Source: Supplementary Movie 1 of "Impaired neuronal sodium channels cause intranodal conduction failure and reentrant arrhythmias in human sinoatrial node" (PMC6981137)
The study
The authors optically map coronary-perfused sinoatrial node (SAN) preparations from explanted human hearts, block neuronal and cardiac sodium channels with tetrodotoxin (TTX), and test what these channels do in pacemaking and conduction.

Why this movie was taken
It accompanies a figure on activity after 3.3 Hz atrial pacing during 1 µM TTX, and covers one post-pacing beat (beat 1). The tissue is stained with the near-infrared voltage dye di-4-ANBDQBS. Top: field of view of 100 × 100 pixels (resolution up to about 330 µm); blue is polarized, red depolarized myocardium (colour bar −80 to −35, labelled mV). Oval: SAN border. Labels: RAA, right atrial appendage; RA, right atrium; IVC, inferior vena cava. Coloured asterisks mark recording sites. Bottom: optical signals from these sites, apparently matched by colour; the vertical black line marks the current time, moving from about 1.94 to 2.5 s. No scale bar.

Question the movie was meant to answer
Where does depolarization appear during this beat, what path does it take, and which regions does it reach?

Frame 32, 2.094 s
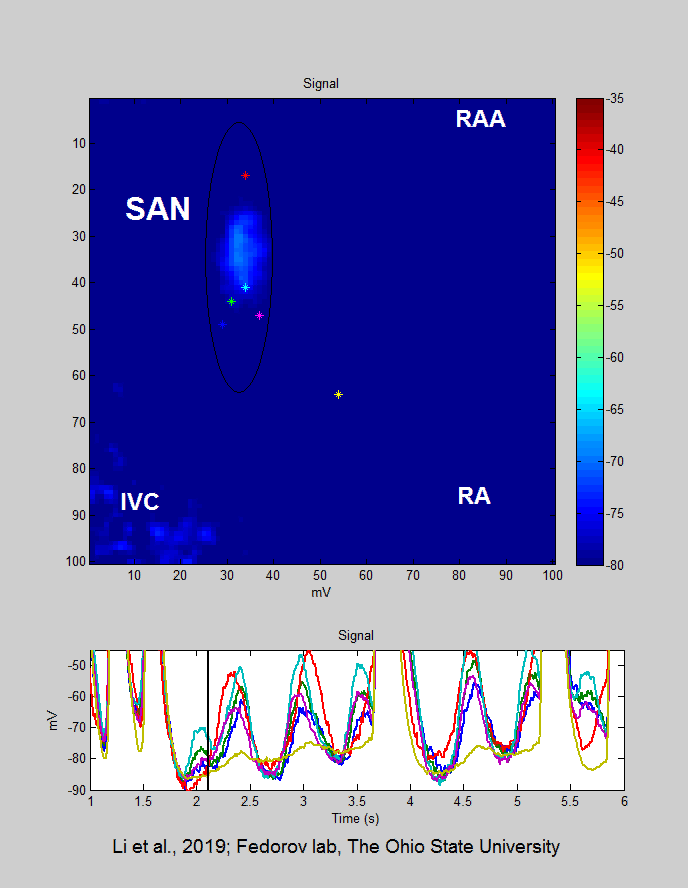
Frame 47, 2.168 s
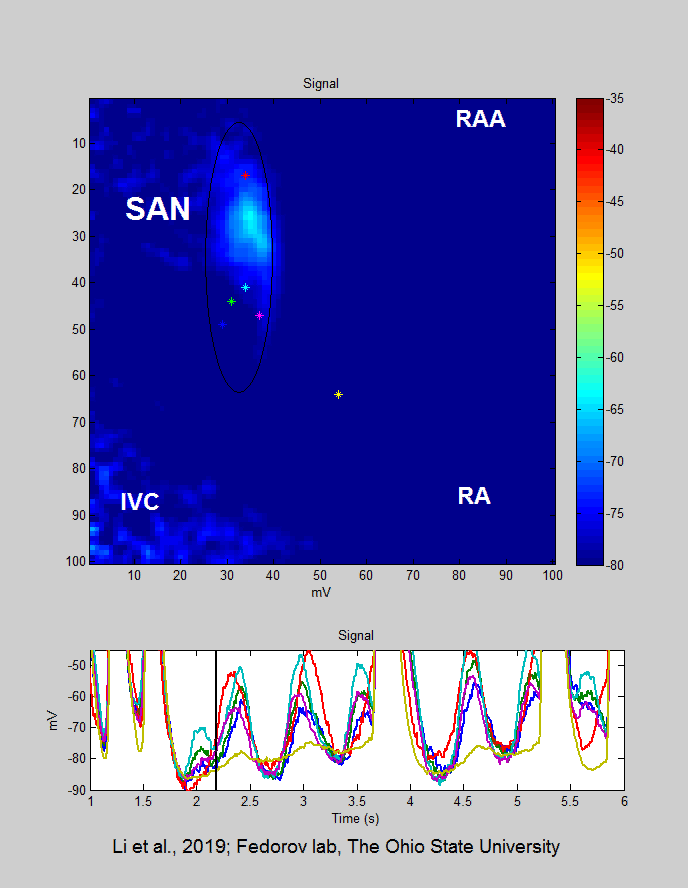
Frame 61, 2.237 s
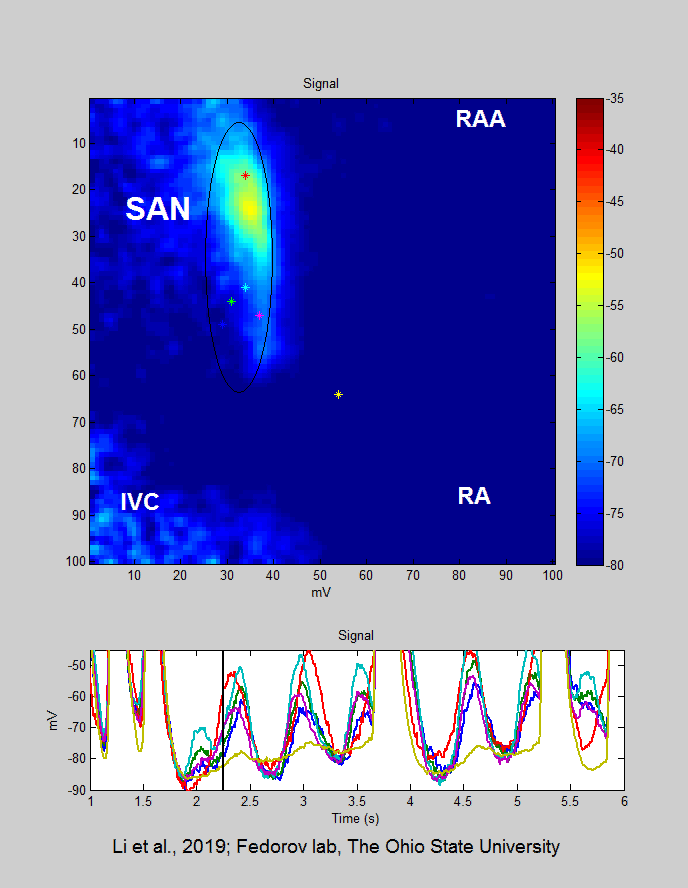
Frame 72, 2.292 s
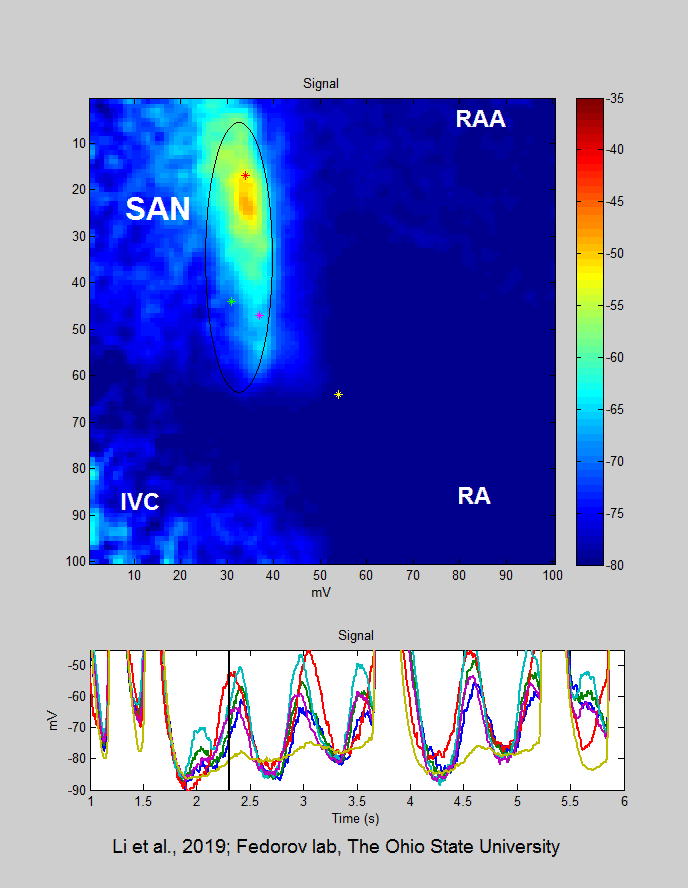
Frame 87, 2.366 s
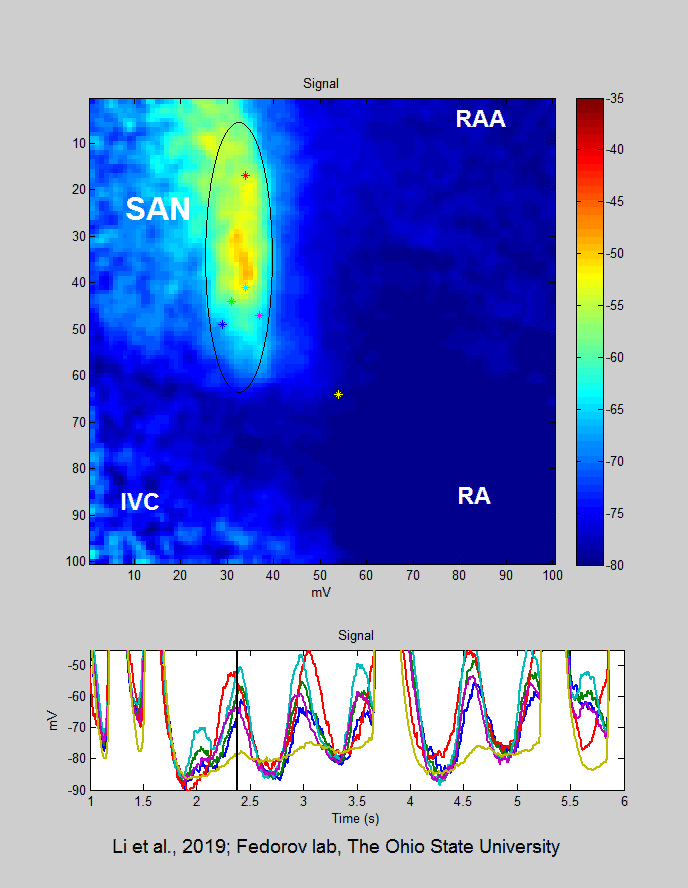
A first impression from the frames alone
A thin lateral strand activates far faster than the nodal core and may be an exit pathway that is entered but does not deliver capture. Seen: a narrow strip of weak depolarization appears along the lateral edge by about 2.16-2.18 s and reaches close to the lower pole by about 2.23 s, while the mid-node medial to it stays near rest. Its lower length rises within about 25-30 ms, much quicker than the upward creep of the core. The strip hugs the border facing the atrium. Inference: it could be better-coupled transitional or pathway tissue, and the authors attribute later captured beats to an inferior lateral exit. If the same strand is that pathway, block would lie at its atrial end rather than at its entrance, which narrows where sodium current or source-sink mismatch matters. Scattered light from the upper core is unlikely to produce so long a strip, but parallel local depolarization is possible.

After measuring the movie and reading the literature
Fast side strip is the published re-entry limb
In one beat of a human heart's pacemaker region under a sodium-channel blocker, a narrow strip on its outer side lights up well before the tissue beside it, but the authors already plot this strip, as the downward arm of a loop inside the node rather than as an exit to the atrium.

First, what could not be tested or came out against. Registered histology and staining of this edge, and breakthrough at 3.65 and 5.2 s, are not available here. The exit-pathway reading therefore rests on indirect tests, which mainly oppose it. The authors' rising re-entry limb also failed my test.

During the first beat after pacing under 1 µM TTX, activity starts mid-node, creeps upward, then a narrow strip lights down the lateral side. Decoded from colour, its lower end advances from row 49 to 61 between 2.14 and 2.23 s, about 4-5 pixels (1.3-1.7 mm) wide as it forms. It is not just the display floor: the unclipped strip trace leads the three central and medial sites by 75-103 ms at half-rise, or 56-84 ms when measured from the trough after the first hump. It is unlikely to be simple scatter.

By fixed voltage the lower length takes about 50-70 ms; only the half-maximum method gives about 26 ms. It exceeds the early upward creep, but the medial lower node later fills just as fast, so speed does not mark a special pathway. The medial tissue was partly recovering from an earlier hump, not simply at rest.

The count is 1 of 9 beats with a lead over 50 ms at cyan, green and blue. In beats 4-9 the strip site ties with or follows cyan. However, it leads blue in 7 of 7 measurable beats, by 15-47 ms outside beat 1, so a milder lateral-first order repeats. Before captured beats 7-9 the strip does not lead the centre, and the atrium lights broadly at least 3 mm away, with frames too coarse for the exact exit. A blocked exit pathway remains possible at about 15%; the authors draw that for beat 2, not beat 1.

The source paper already shows the event. Fig. 4c maps this beat with the early lateral band and descending arrow, labelled exit block micro-reentry; the movie description gives longitudinal dissociation without exit. Canine precedent is reviewed in PMC4325882. That the medial side was refractory or fibrotic is inference.

What remains is a qualification. Medial half-rise shows no bottom-to-top order in 9 of 9 settings and fills from the lateral side. Quantised colour, smoothing and signal extraction limit this, and it is one beat in one heart: a question about how complete the loop was, not a refutation.

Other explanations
(a) Exit pathway entered but blocked at its atrial end. The deciding tests, registered histology of this edge and connexin/Nav staining, cannot be run; the overlay on breakthrough at 3.65 and 5.2 s cannot be run because neither movie shows those frames. What could be run came out mainly against: before captured beats 7-9 the strip site does not lead cyan (7, 7 and 30 ms later), and the first suprathreshold atrial areas are broad, nearest edge 3-6 mm and centroids 7-12 mm from the strip's lower end, though frames are about 10 ms apart, too coarse for the exact site. For: the strip ends near the inferior lateral SACP drawn by the authors; beat 7 retains a 20-30 ms lateral-before-medial order; the authors draw an arrow into the inferior lateral SACP, blocked, for beat 2, not beat 1. 0.15.
(b) Scatter from the upper core. Beside it, signal falls from 15-20 mV to near 0 in about 6-9 px, while the strip runs about 25 px. Only the lateral fall-off was measured. 0.03 as sole cause.
(c) Parallel local depolarization or a second lateral focus. For: red and magenta half-rises are within 9-19 ms; half-maximum timing is nearly simultaneous along much of the strip. Against: ordered thresholds. 0.2.
(d) Display floor. It sets apparent first appearance, but unclipped traces keep the lead. 0.03 as sole cause.
(e) SAN signal extraction or spatial smoothing: untestable without raw data.

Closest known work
Nearest: PMC6981137 (source, opened): same beat, same lateral band, named as the descending limb of intranodal micro-reentry. Left over: only the strip's measured timing across beats and the missing bottom-to-top order in the medial limb. PMC4325882 (opened at reentry passages): review of canine SAN micro/macro-reentry on fibrotic strands with exit block, from Glukhov 2013; same mechanism, different species and disease, no TTX. PMC10760897 (opened at passages): human SAN model, vulnerability to pacing-induced exit block and reentry with INa suppression; no mapped strip. Glukhov 2013 seen only through the review and peer review file.

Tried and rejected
Scatter (lateral fall-off too steep). Clipping as sole cause. Baseline bias from the first hump: lead shrinks by up to about 30 ms but stays. Uniquely fast strand: medial lower node equally fast. My own earlier wording that the lead disappears in other beats: corrected, because it persists against blue. Maximum-slope map: noisy from 64-level colour. Beats 6 and 9: low amplitude (strip 5-7 mV), beat 6 green/blue and beat 9 blue not measurable. Half-rises of beats cut by the panel top are approximate; Movie 2 maps are clipped at -75 mV and coarse in time.

